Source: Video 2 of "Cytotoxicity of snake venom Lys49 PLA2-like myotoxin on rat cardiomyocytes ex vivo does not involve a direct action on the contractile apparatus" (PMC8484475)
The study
The authors isolate single ventricular cardiomyocytes from adult male Lewis rats and test how Myotoxin II (Mt-II), a Lys49 PLA2 homolog without enzymatic activity from Bothrops asper venom, acts on intact cells and on skinned cells (membranes removed).

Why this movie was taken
It is an example recording from the test of Mt-II at several concentrations on intact cells. Cells adhere to a laminin-coated coverslip in HEPES solution at 37 °C. A bolus of Mt-II is gently added to the well, final concentration 25 µg/mL; the moment of addition is not labelled. One region is observed continuously in bright field, 4X; there is no stain or fluorescent marker. Rod-shaped cells with clear edges count as viable; other cells were probably damaged during isolation. The printed clock ("t", in ms) reads about 9.3 s in the first usable frame and 143.4 s in the last; the printed interval is 216 ms. The scale bar is 200 pixels (no micrometre value). Video 3 is the same set-up at another dose; the file order points to Video 2.

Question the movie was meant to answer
Does the toxin change the shape or movement of intact cardiomyocytes at this dose, and if so, when and in which cells?

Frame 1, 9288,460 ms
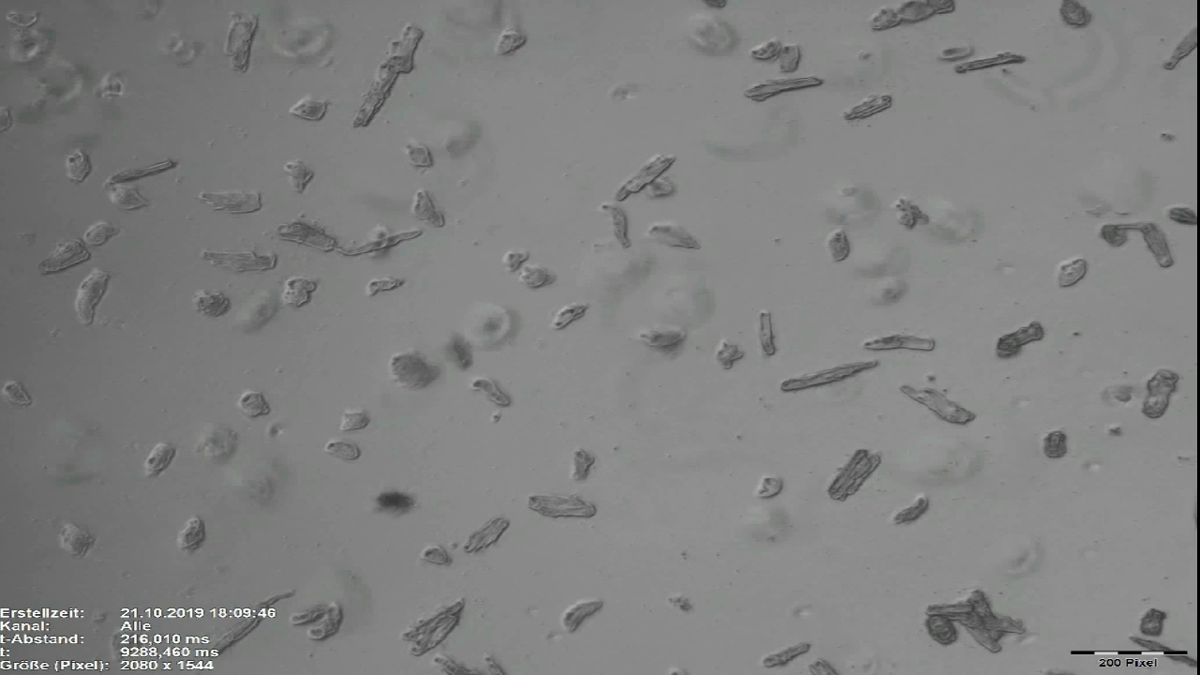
These are single ventricular muscle cells from adult rat heart, each packed with sarcomeres aligned end to end, so an intact relaxed cell is a long rod. Its sarcolemma keeps calcium about ten-thousand-fold lower inside than outside. Normally, depolarization admits a little calcium through L-type channels, the sarcoplasmic reticulum releases more, the myofilaments shorten, and SERCA and Na/Ca exchange restore rest. The rod shape therefore reports both membrane integrity and calcium control: in cardiomyocytes generally, uncontrolled calcium entry or ATP loss drives irreversible hypercontracture into a short, rounded form. Mt-II cannot hydrolyse phospholipid, but in skeletal muscle related Lys49 toxins permeabilize the sarcolemma; the experiment asks whether heart cells respond too.

The population is mixed at this point. Many cells are still elongated, sharp-edged rods, some with lengthwise striping, so their sarcomeres are probably relaxed and their membranes intact. Many others, including most in the close-up, are already short, rounded or ragged, probably injured during isolation, and can reveal little further shortening. Blurred cells lie out of the focal plane, perhaps unattached. A single frame cannot show beating, nor whether toxin has arrived, so the rods serve as the reference for later change.

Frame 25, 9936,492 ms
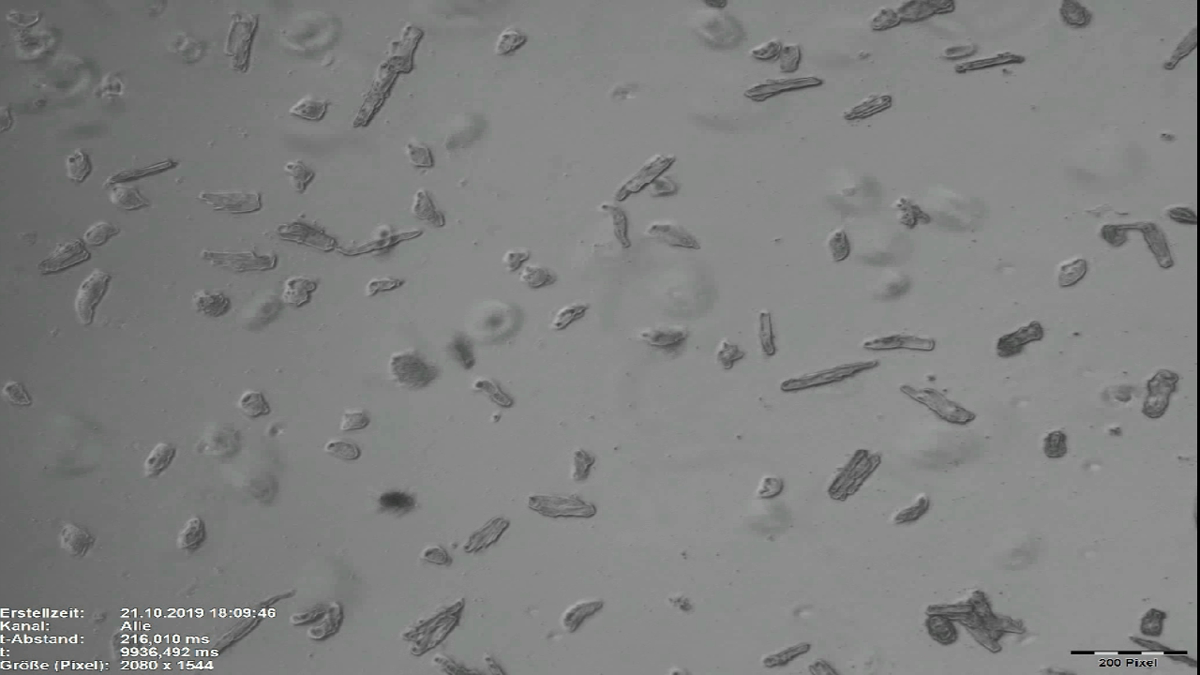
The attached cardiomyocytes stay at rest over these 0.65 s: the rods keep their length, straight edges and position, and the already shortened cells keep their form. No twitch, travelling wave of shortening or hypercontracture is visible. Healthy rat ventricular cells are usually quiescent without pacing, because their inward-rectifier potassium current holds the membrane near the resting potential, so stillness here suggests preserved calcium control rather than lost function. A twitch at 37 °C can be over within a few hundred milliseconds, however, so sampling every 216 ms could miss a brief one.

The blurred cells drift slightly in a shared direction while the sharp ones hold still, which supports the earlier guess that they float above the laminin. Fluid is therefore moving, perhaps from the bolus or from convection; this does not establish that Mt-II has reached the membranes. Any toxin effect on shape has yet to appear.

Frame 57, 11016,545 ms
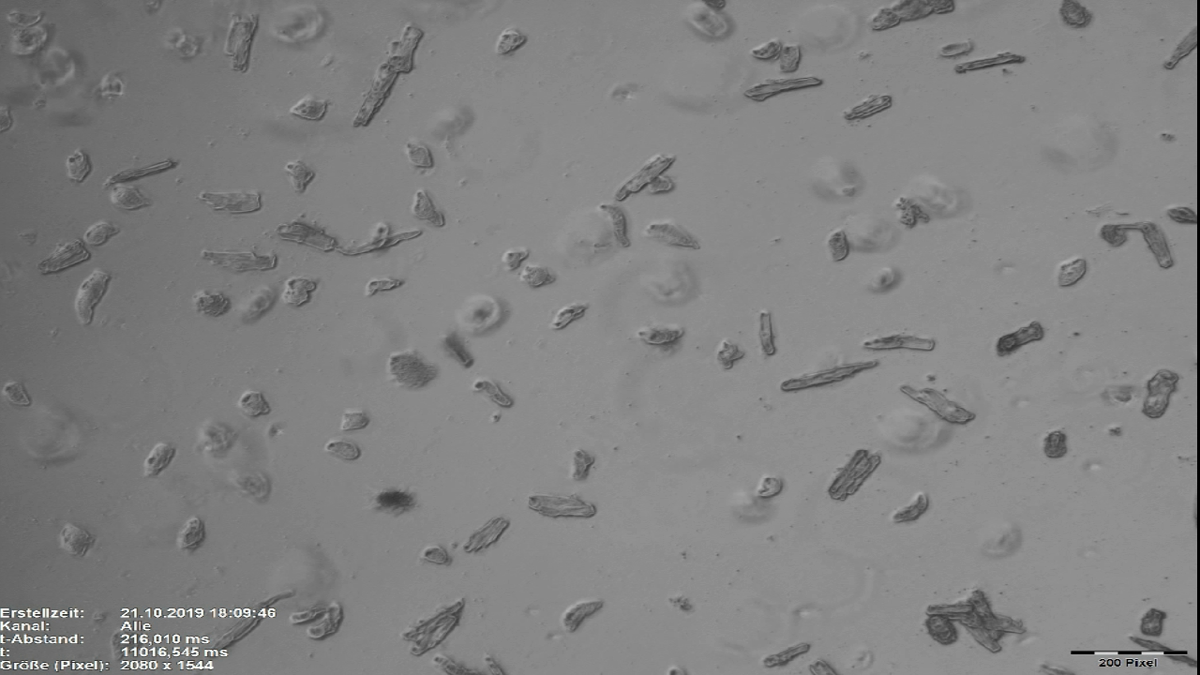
The attached cardiomyocytes remain quiescent for another 1.1 s. Every rod I can follow keeps its length and straight edges, with no twitch, local shortening or rounding, and the injured cells do not change form either. Their sarcolemma is therefore either not yet reached by enough Mt-II or not yet leaking enough calcium to engage the myofilaments. The movie cannot separate these, because a membrane could begin to depolarize or leak with no change in outline.

The suspended cells keep drifting together, and several gain sharper outlines, including a small one that now shows a short rod shape. The attached cells stay equally sharp, so this is probably sinking toward the laminin rather than a focus shift. That strengthens the view that these cells are carried passively by fluid; their movement is not contraction. Newly settling cells should be kept apart from the attached rods when judging any later response.

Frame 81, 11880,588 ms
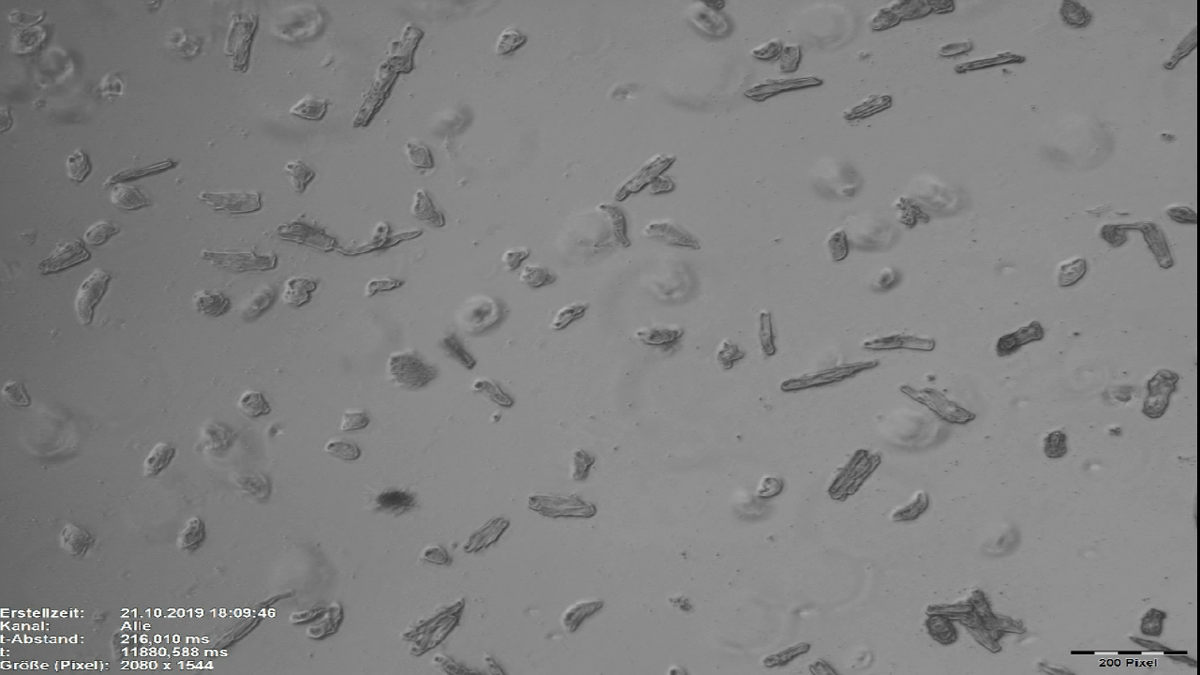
The attached cardiomyocytes remain mechanically at rest for another 0.86 s. The rods keep their length, ends and edges, and the already rounded cells keep their form, so no cell shows a twitch, local shortening or hypercontracture. This extends the resting baseline to about 2.6 s from the first frame. It does not show that the cells resist Mt-II: the toxin may not have reached them in sufficient amount, or an early leak may still be offset by calcium extrusion and SERCA uptake. Shape reports only the calcium that escapes this control and engages the myofilaments.

The suspended cells now barely shift sideways, while a few, including the small short rod, become slightly sharper. The fluid is therefore probably calming and these cells are still sinking toward the laminin. With less flow carrying them, any later movement will be easier to recognise as contraction.

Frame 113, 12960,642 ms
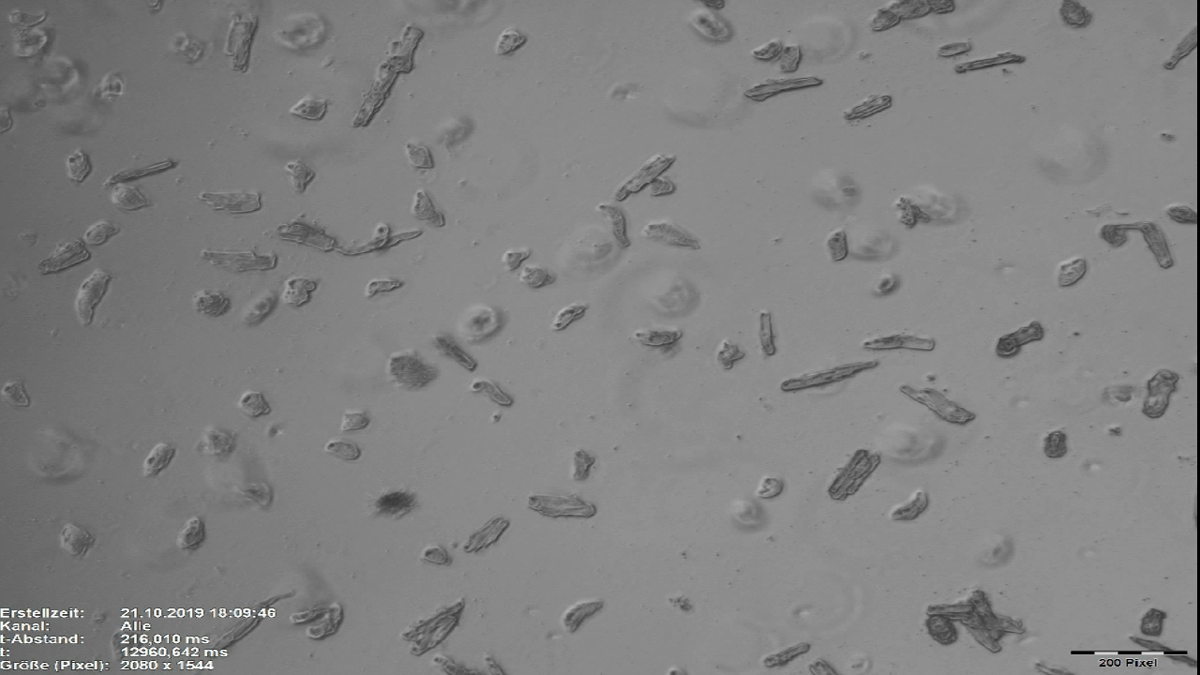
The attached cardiomyocytes are still mechanically quiet after another 1.1 s. The rods keep their length, straight edges and sharp ends, and the injured cells keep their form, so no clear twitch or hypercontracture is visible. About 3.7 s of baseline now shows no calcium rise large enough to shorten a rod obviously. A shortening of about 1% would be hard to see in these heavily compressed opening frames, and a smaller leak, a depolarization or late arrival of Mt-II remains possible.

The suspended cells move again, but the other way: several that had drifted in one direction and then stopped now swing back. The early current has therefore died away and a weak return flow carries them. The small short rod among them now looks longer and clearer. Its sarcomeres have probably not lengthened; a stiff rod tilting flat as it sinks shows more of its true length. The reverse matters for the toxin question, because a tilting loose cell could mimic shortening. Only shortening in a cell already lying flat and attached would be convincing evidence of contraction.

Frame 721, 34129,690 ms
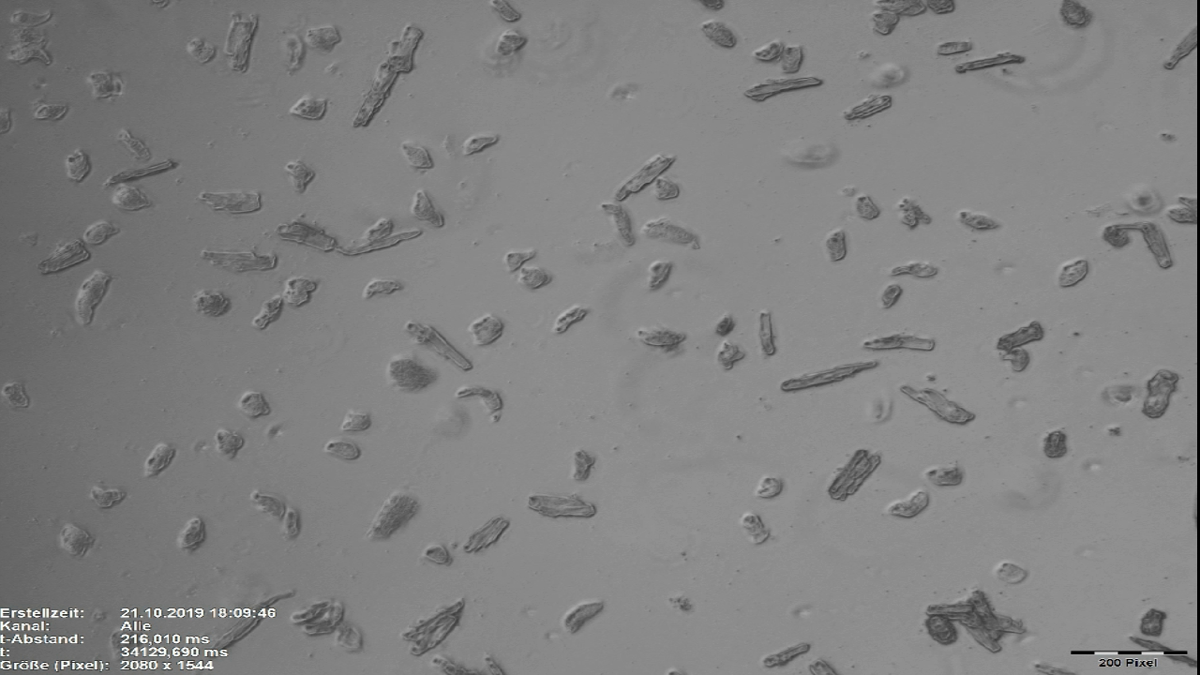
The attached rods are now contracting by themselves. From about 13.2 s, one rod after another shortens by some 1 to 2.5% of its length for about half a second and relaxes fully; I count about 38 such twitches in 21 s among 21 followed rods and bundles. The fastest repeats every 5 s, while others twitch once or twice. Neighbours are out of step, and the two ends of a rod often move a fraction of a second apart, so each cell triggers itself rather than following a common stimulus. The probable cause is spontaneous calcium release from the sarcoplasmic reticulum spreading as a wave, known in isolated rat ventricular cells with modest calcium overload (PMC5852542). Whether isolation, warming or toxin loaded them cannot be told. Complete relaxation shows that SERCA and Na/Ca exchange still clear the calcium, and no followed rod is left shortened.

The rounded cells I followed do not twitch, as expected of injured cells. Many suspended cells settle. The loose rod reaches about twice its first apparent length by 17 s, and a compact dark cell nearby becomes a broad striped one, both supporting tilting flat.

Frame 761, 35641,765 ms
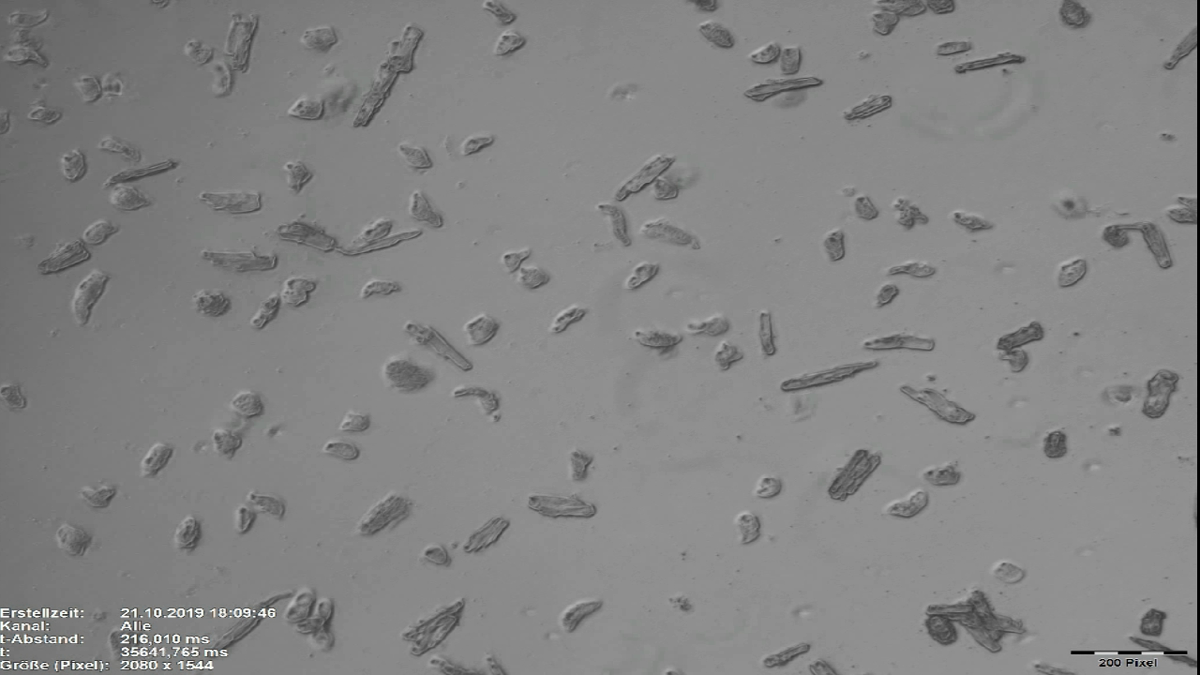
A sudden fluid movement tugs on the weakly anchored cells while the intact rods hold their places. Within one 216 ms step at 34.3 s, suspended cells jump and many short, rounded cells shift slightly in one shared direction, then keep moving for about another second. One slides past its curved neighbour, ending roughly half a cell length away. Cells contracting would shorten along their own axes, so this is passive transport. Cardiomyocytes generally grip laminin through integrins such as α7β1; injured cells probably grip poorly, being rounded and offering little contact. Near the middle, a compact dark cell becomes a longer, paler one beside its former place, probably having tipped flat.

At least one rod gives another brief twitch at about 35 s and relaxes, so the spontaneous contractions continue through the disturbance; other possible ones are obscured by drifting cells. No rod stays shortened.

The field also brightens by about 2% over the same 1.5 s, mostly on one side, as a changed liquid surface would do. That fits the Mt-II bolus or other handling, and fits a mere pause in recording less well. If toxin has arrived, any calcium leak is not yet holding the rods' myofilaments shortened.

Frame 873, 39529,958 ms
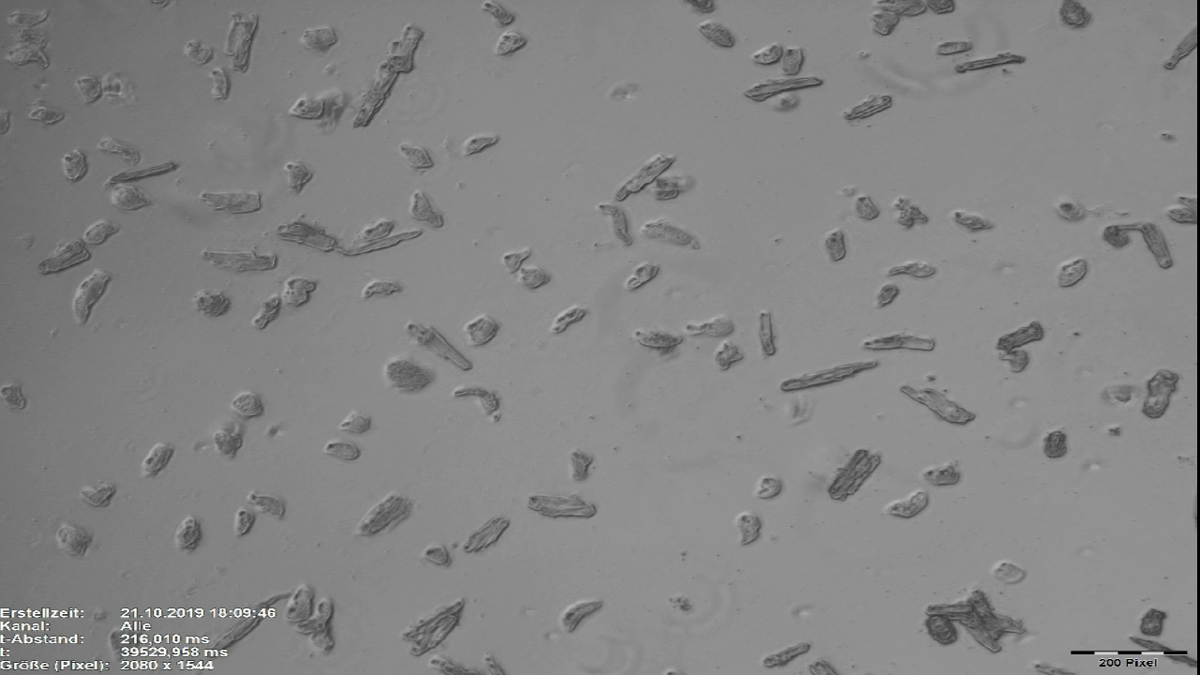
The attached rods hold their places and resting length but keep twitching singly: about seven shorten by 1 to 2% and relax within these 3.9 s, including a long slender rod at 37.2 s, a broad one at 38.4 s and the dark chain at 39.1 s. They remain out of step and occur at about the earlier rate, so the fluid movement neither silenced nor visibly drove them. Since rods contracted before it, these twitches are not evidence that toxin has just arrived. Any additional calcium entry is still too little, or cleared too well, to hold the myofilaments shortened.

The loosely held injured cells now barely creep, so the fluid pulse has mostly passed and left their shapes unchanged, which supports passive transport. More cells are still reaching the laminin: a blurred round cell sharpens in place, a faint one appears beside a rod, and diffuse shadows probably come from cells or debris far above focus. The renewed flow probably brought in or resuspended them. That fits gentle addition of a bolus but does not identify it, and Mt-II contact with the sarcolemma remains unproven.

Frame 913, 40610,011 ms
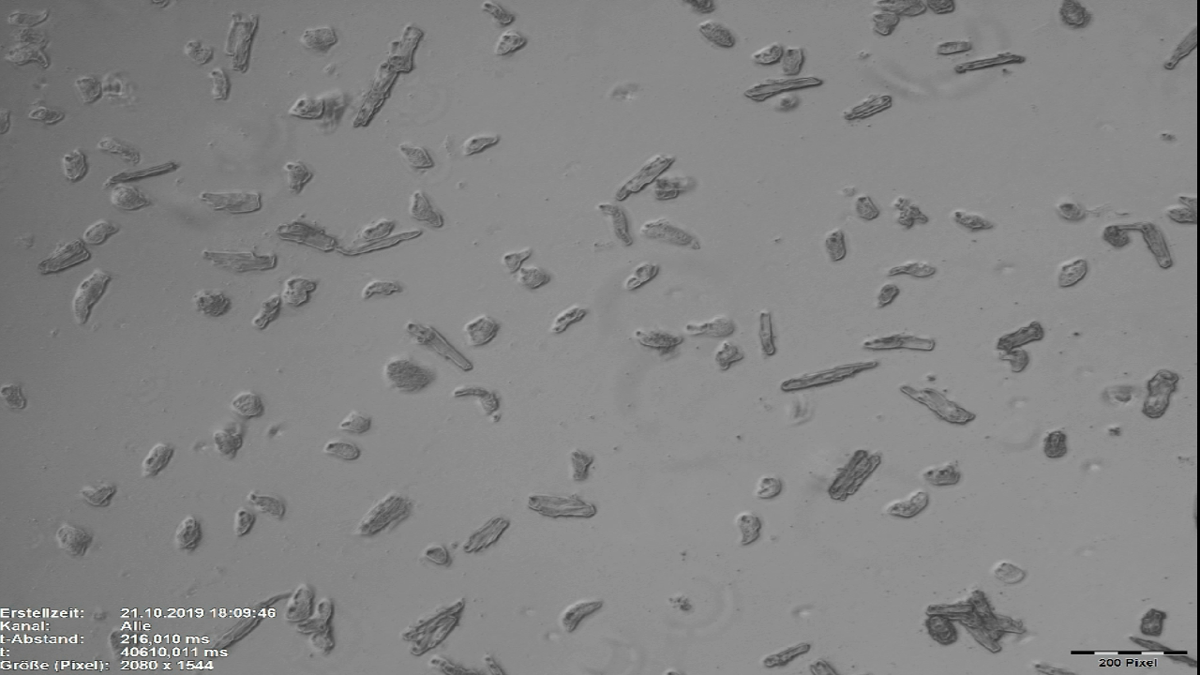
Two attached cells twitch and relax in these 1.1 s while the others stay at their resting length: the rod that had tipped flat earlier, at 39.8 s, and a bundle of rods, at about 40.4 s. Each shortens by only about 1 to 2%, with no lasting loss of length. Contraction in the newly settled rod shows that its excitation-contraction machinery survived isolation and settling, and that its earlier apparent lengthening was a change of posture in a living cell. The other followed rods, including the paired and overlapping ones, keep their ends in place, which is expected when most wait 10 s or longer between twitches.

The short, injured cells have almost stopped creeping, and only diffuse shadows of material far above the laminin still change faintly. The shared displacement therefore ended with the flow, without leaving any change in cell shape, which again supports passive transport. If that flow was the Mt-II bolus, about 6 s have passed without sustained shortening. Toxin may still be diffusing to the sarcolemma, or calcium extrusion and SERCA uptake may be offsetting an early leak; outline alone cannot distinguish these from no effect.

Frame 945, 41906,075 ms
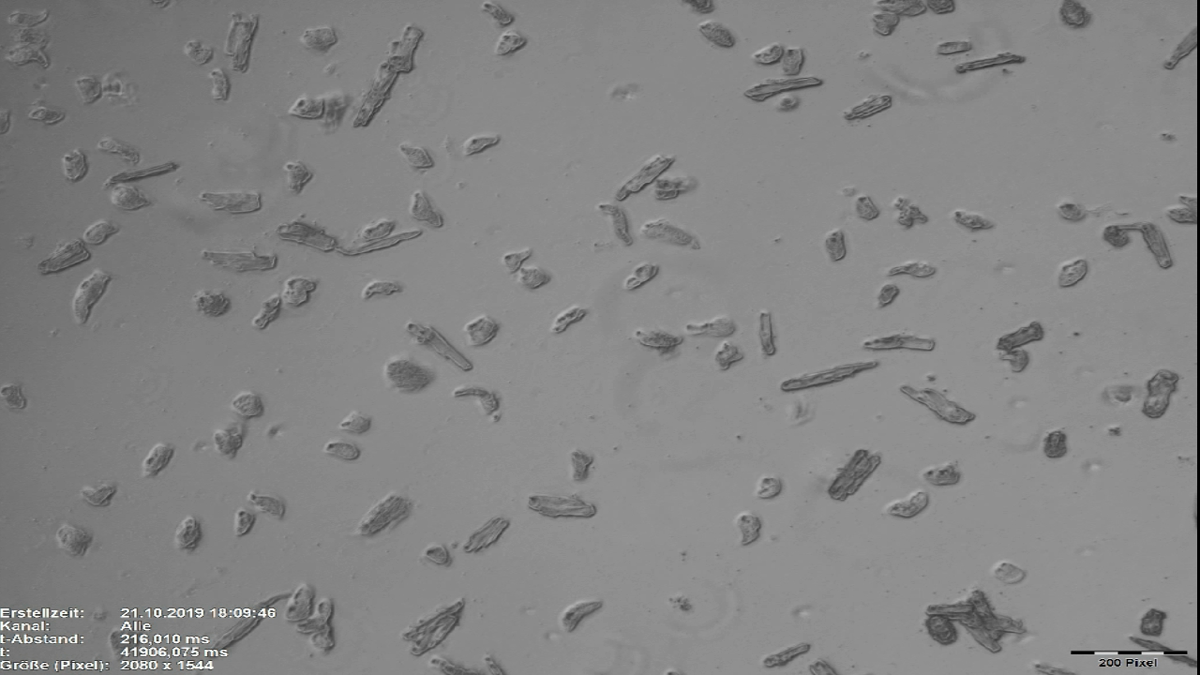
The attached cardiomyocytes continue their scattered, self-limited twitching: over these 1.3 s one long pale rod shortens slightly at 41.1 s and the parallel pair at 41.4 s, and both relax. The other followed rods keep their length and end positions, including the slender one touching a rounded cell. The injured cells do not change form. Faint shadows of material far above the laminin still shift slightly.

Each twitch reports a brief calcium rise that the cell then clears, so calcium release and relaxation both work in these rods. Any Mt-II at the membrane has not yet produced a sustained calcium rise large enough to keep a rod short, or loss of ATP severe enough to lock one into rigor. If the earlier flow did bring the bolus, the delay is now roughly 6 to 8 s. Such a lag could reflect mixing, toxin binding to the sarcolemma or calcium buffering. It is equally compatible with toxin added earlier, not yet added, or without effect at this dose.

